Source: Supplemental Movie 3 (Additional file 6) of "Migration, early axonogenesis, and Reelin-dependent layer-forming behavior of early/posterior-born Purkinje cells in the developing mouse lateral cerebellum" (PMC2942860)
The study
The authors label cells born on a chosen day by injecting adenovirus into the fourth ventricle of mouse embryos, then follow the shape and position of young Purkinje cells in fixed sections and live slices of the lateral cerebellum, in normal and reeler (Reelin-deficient) embryos.

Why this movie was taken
To watch one labelled cell live in a normal slice. Virus was given at E10.5 and the slice (200 to 250 µm thick, in collagen gel) was made at E13.5. The grey signal is membrane-targeted Venus, viewed by widefield fluorescence with a 10x objective. The cell is called Purkinje-like. Single panel: anterior left, posterior right, pial surface top, ventricular surface bottom; white squares outline the slice. Authors' arrows: magenta, soma; green, axon-like process; orange, non-axon process. Images every 5 min for 14.9 h (printed label); the file has fewer frames than that implies. No scale bar.

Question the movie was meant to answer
Do the position of the soma and the shape and direction of each process change during culture, and if so how?

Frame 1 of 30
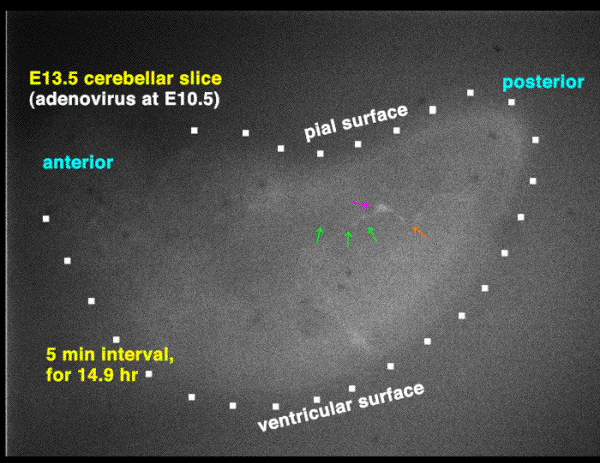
Purkinje cells arise in the ventricular zone of the cerebellar primordium around E10.5 to E12.5 (PMC7768274), leave it after their last division, and settle beneath the pia, with Reelin from cells in the outer cerebellum and the cerebellar nuclei needed for normal positioning (PMC2242849). Adenovirus in the fourth ventricle infects progenitors touching the ventricle, and other work with this method shows that label persists mainly in cells born near the injection day. Membrane-targeted Venus therefore marks an E10.5 cohort three days later and outlines its somata and thin processes. The slice tests whether such a young neuron stays put while remodelling its processes, or moves its soma along one of them.

At the start, the Purkinje-like cell has already left the ventricular zone: its soma lies about a third of the way from the pia to the ventricle. It is bipolar along the anterior-posterior axis, but both processes slope deeper as they leave the soma. The axon-like process runs anteriorly as a thin, faint line, traceable at least as far as the non-axon process before it fades. The non-axon process extends posteriorly and toward the ventricle, diverging by roughly 50 degrees from the local pial surface. No process is visible reaching the pia, so this cell does not look like one climbing radially, though widefield blur could hide fine branches. The diffuse, elongated signal near the ventricular surface is probably other labelled cells, possibly radial progenitors. One frame cannot show movement.

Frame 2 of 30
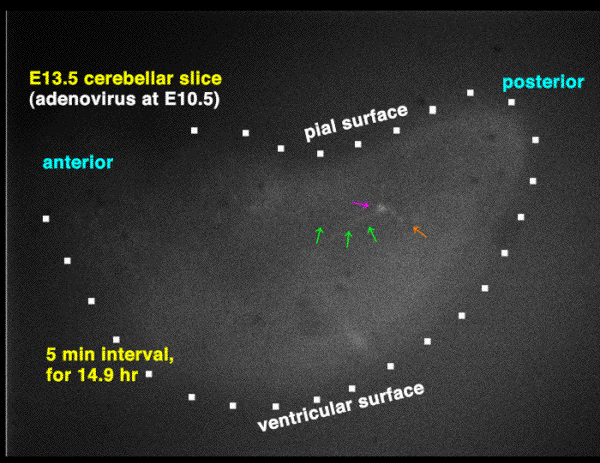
The Purkinje-like neuron holds its position over this first interval: its soma has not measurably shifted toward the pia or along either process. If the frames are spread evenly over the recording, this step is about half an hour. Such a short pause cannot separate a settled neuron from one resting between steps, since migrating neurons in other brain regions often advance in bursts.

The posterior process still leaves the soma in the same direction, toward the ventricle, and reaches about as far as before, so the cell keeps that side of its polarity and has not begun to retract it. The anterior axon-like process is fainter but still follows its course near the soma. The slice and the empty area around it dim together, which points to a change in illumination or exposure rather than bleaching or loss of membrane. The labelled patch near the ventricle looks more compact, which could be rearrangement among those cells, but a single dimmer frame cannot establish it.

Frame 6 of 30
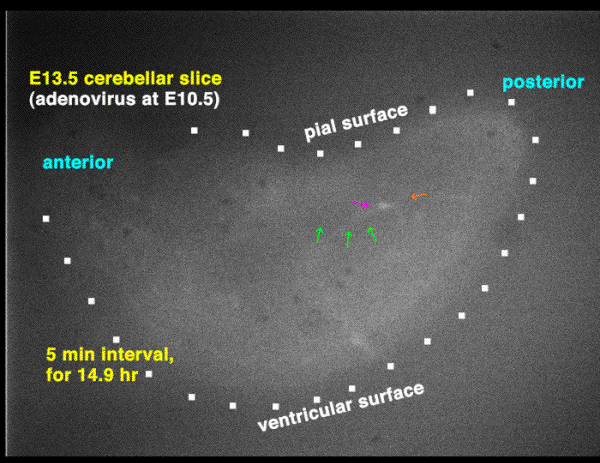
The Purkinje-like neuron is redirecting its non-axon side while its soma stays almost in place. In the skipped frames the process still slants toward the ventricle at about 1 to 1.5 h, with a thick base; at about 2 h, if the frames are evenly spaced, the authors' non-axon arrow moves to the pial side and a faint limb leaves the soma that way. Here the soma is drawn out posteriorly into a short stub lying between the old direction and the new, and a trace of the ventricle-directed limb remains beyond it. The cell is therefore probably adding a branch from the same base before removing the old process, rather than swinging one process round, though both limbs are near background. Local actin and microtubule remodelling probably drives the change, letting the cell sample a new direction without yet pulling its soma along.

The base of the axon-like process still leaves the soma on its anterior, deeper side, but its distal course is too faint to judge. Because tissue glow has risen again, the earlier dimming was a fluctuation of illumination or exposure, not bleaching. The labelled patch near the ventricle persists.

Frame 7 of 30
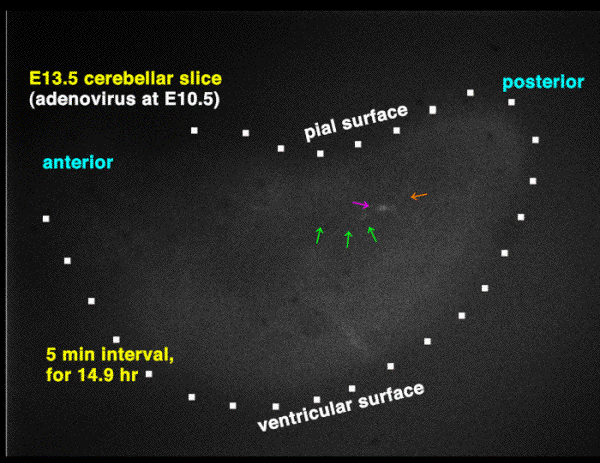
The Purkinje-like neuron remains undecided on its posterior side and does not move its soma: any shift is too small to separate from slice drift or focus. A short stub still leaves the soma posteriorly, and a faint continuation dips from it toward the ventricle, along the course of the original process, while the limb on the pial side, where the authors' arrow points, cannot be followed beyond its base in this dim frame. The old limb has therefore probably not been fully withdrawn, and the new direction is not yet stabilised. Short-lived probing by several limbs would fit a young neuron whose cytoskeleton has not committed to one axis, but each limb is close to background and focus could favour one over the other.

On the anterior, deeper side, Venus-labelled membrane still marks the start of the axon-like process, as it has since the beginning. The axon base has thus persisted while the opposite side is remodelled, although nothing here shows growth.

The labelled cells near the ventricle look elongated across the wall, so their compact appearance early on was more likely focus or dimming than rearrangement.

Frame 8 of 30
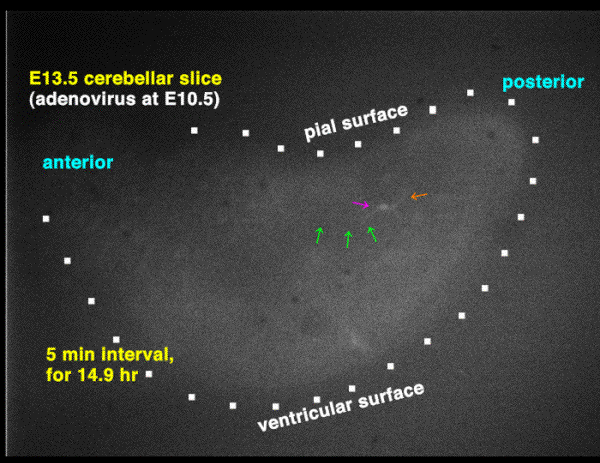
The Purkinje-like neuron still keeps its soma in place while holding processes out on both sides, so this interval shows remodelling rather than migration. Just beyond the soma the posterior process forks: one faint limb tilts toward the pia, where the non-axon arrow points, and a weaker one dips toward the ventricle along the original course. Each limb alone is close to background here, but both can be seen when this frame is combined with the three before it, so the fork is probably real and has lasted about 1.5 h if the frames are evenly spaced. The cell therefore seems to reorient by adding a branch before removing the old one. Such overlap would let it test the new direction without losing its hold on the old, although the movie does not report adhesion or the cytoskeleton.

On the anterior, deeper side, Venus-labelled membrane forms a faint line from the soma toward the nearest axon arrow, on the same course as at the start. This confirms that the axon base persisted through the branching, without showing that the axon grew.

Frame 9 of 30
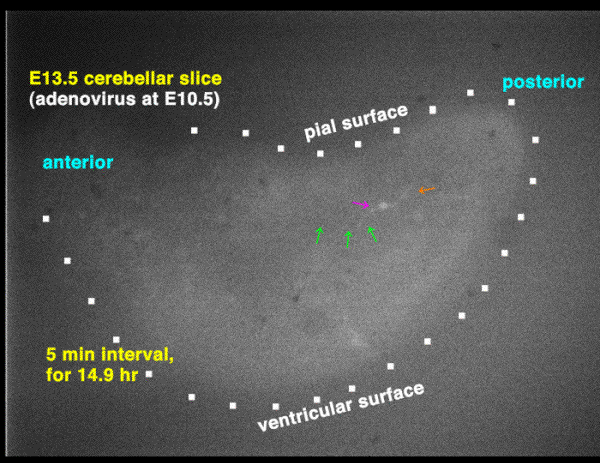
The Purkinje-like neuron is probably lengthening its non-axon process while its soma stays in place. The authors' non-axon arrow has moved farther posterior and slightly toward the pia, and a very faint line of Venus-labelled membrane runs from the soma in that direction. This favours the pia-tilting limb of the possible fork as the one being kept, while the ventricle-directed limb is not distinguishable here. The tip itself is barely above background, so the arrow is the main evidence for extension. Actin-driven advance at the tip, followed by microtubules filling the new length, could produce such growth without pulling the soma along.

The soma looks a little more compact, but its displacement is negligible. Membrane signal persists at the axon base on the anterior, deeper side, with no clear change in its course. Because the tissue and surrounding background have brightened together, intensity changes in this interval say nothing reliable about Venus levels or process thickness.

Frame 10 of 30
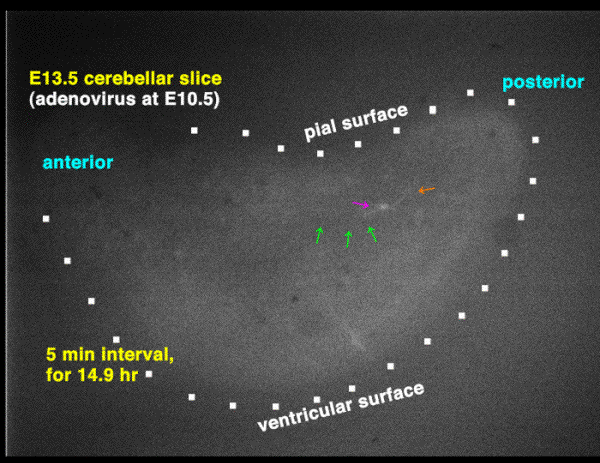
The Purkinje-like neuron now holds a clearly resolved, longer non-axon process on its posterior side, while its soma remains in place. Venus-labelled membrane runs from the soma almost parallel to the pia, then bends gently toward it and reaches close to the non-axon arrow. This supports the extension that rested mainly on the arrow in the previous frame. Because the arrow has not moved and the tissue haze has dropped, the clearer line probably reflects better contrast more than new growth in this interval.

No ventricle-directed limb is visible even with this improved contrast, so the cell has probably withdrawn it, if the fork was real. The axon base still leaves the soma on the anterior, deeper side, making the neuron roughly bipolar across its soma. The cell therefore seems to have reoriented one process while keeping the other, probably through local cytoskeletal control rather than rotation of the whole cell. Whether the soma will follow the new process is still open.

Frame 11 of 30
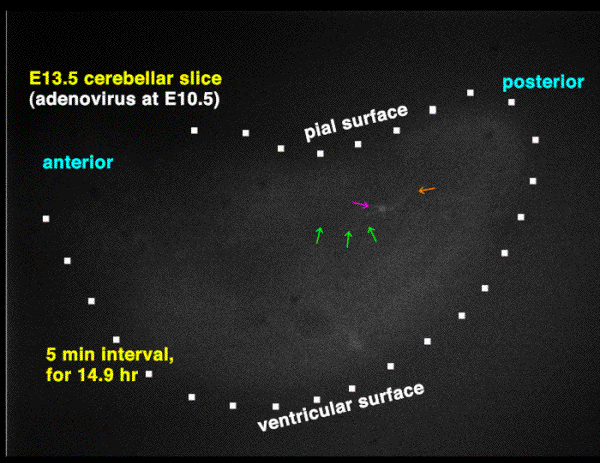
The Purkinje-like neuron keeps the bipolar arrangement it had reached, with its soma still in place. The non-axon process leaves posteriorly, nearly parallel to the pia, then bends toward it along the same path. It remains faintly traceable although the whole slice has dimmed, so the process has outlasted one more interval and is probably more than a brief exploratory protrusion. Microtubules extending into it could provide that stability, but the membrane label cannot show them. Its tip is too faint to tell whether it is still growing.

The soma looks slightly rounder, and a weak nub may point toward the ventricle, but both are near the noise and do not establish a new branch or the return of the earlier limb. The axon base persists faintly on the anterior, deeper side. So far the long posterior process has not drawn the soma after it, which fits process remodelling without migration, though a delayed soma movement remains possible.

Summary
Purkinje cells leave the ventricular zone after their last division and settle beneath the pia, guided partly by Reelin. This E10.5-labelled, Purkinje-like neuron already lay about a third of the way from pia to ventricle when recording began. It first rebuilt its non-axon side with its soma still, then moved its soma along the new process. Times assume evenly spaced frames, about 0.5 h apart.

At 0 to 1.5 h (frames 1 to 4), its non-axon process slanted posteriorly toward the ventricle. At about 2 to 3.5 h (frames 5 to 8), a second limb tilted toward the pia while the old one faded, so the process probably forked. From about 4 to 5 h (frames 9 to 11), only the pial limb remained, longer and bending gently toward the pia. The notes end there, but the file continues. From about 6.5 h (frame 14), the base of this process thickened; at about 8 to 11 h (frames 17 to 23), the soma stretched into it and shifted posteriorly, and the process steepened. By the end, soma and process formed one spindle aimed posteriorly and toward the pia. Local cytoskeletal remodelling probably drove this.

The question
Yes: both soma position and process direction change, in that order. The soma stays within small drift for about 7.5 h (frames 1 to 16), then moves posteriorly by about two soma widths, mostly at about 8 to 11 h. This exceeds slice drift, and the labelled patch near the ventricle stays put. The movement runs nearly along the pial contour, so depth below the pia hardly changes. The non-axon process turns from ventricle-directed (about 50 degrees away from the local pial contour) to roughly parallel to it (frames 9 to 12), then to about 20 to 30 degrees toward it (frames 20 to 30). The axon-like process keeps its anterior, deeper direction where visible. It is traced farthest in frames 1 to 4, only its base is seen by frames 9 to 13, and it is not reliably traceable afterwards; the fixed arrows do not show whether it thinned, left focus or retracted. One cell cannot represent the population.

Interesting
1. The soma moved only after the non-axon process had been redirected for hours, and the direction of travel followed that process. This resembles the cortex, where multipolar neurons extend an axon, then stabilise a pia-directed leading process and migrate with the axon trailing (PMC4231986). I am confident of the order; the shared mechanism, and any bias from Reelin, are guesses. Imaging the centrosome in normal and reeler slices would test both.

2. The process seems to have forked before the ventricle-directed limb was lost, which would mean the cell tries a new branch before withdrawing the old one. Confidence is moderate: both limbs show when frames 5 to 8 are combined, but each is near background in single frames. Two-photon imaging of F-actin and microtubule reporters every 5 min could separate branching from swinging.

3. Labelled cells near the ventricle stayed in place and looked elongated across the wall, three days after infection, then faded in the second half. They could be progenitors retaining virus or neurons that left late, and the fading could be loss of focus. Confidence is moderate for persistence and low for identity. Staining for Sox2 and Corl2, plus EdU, would distinguish these.

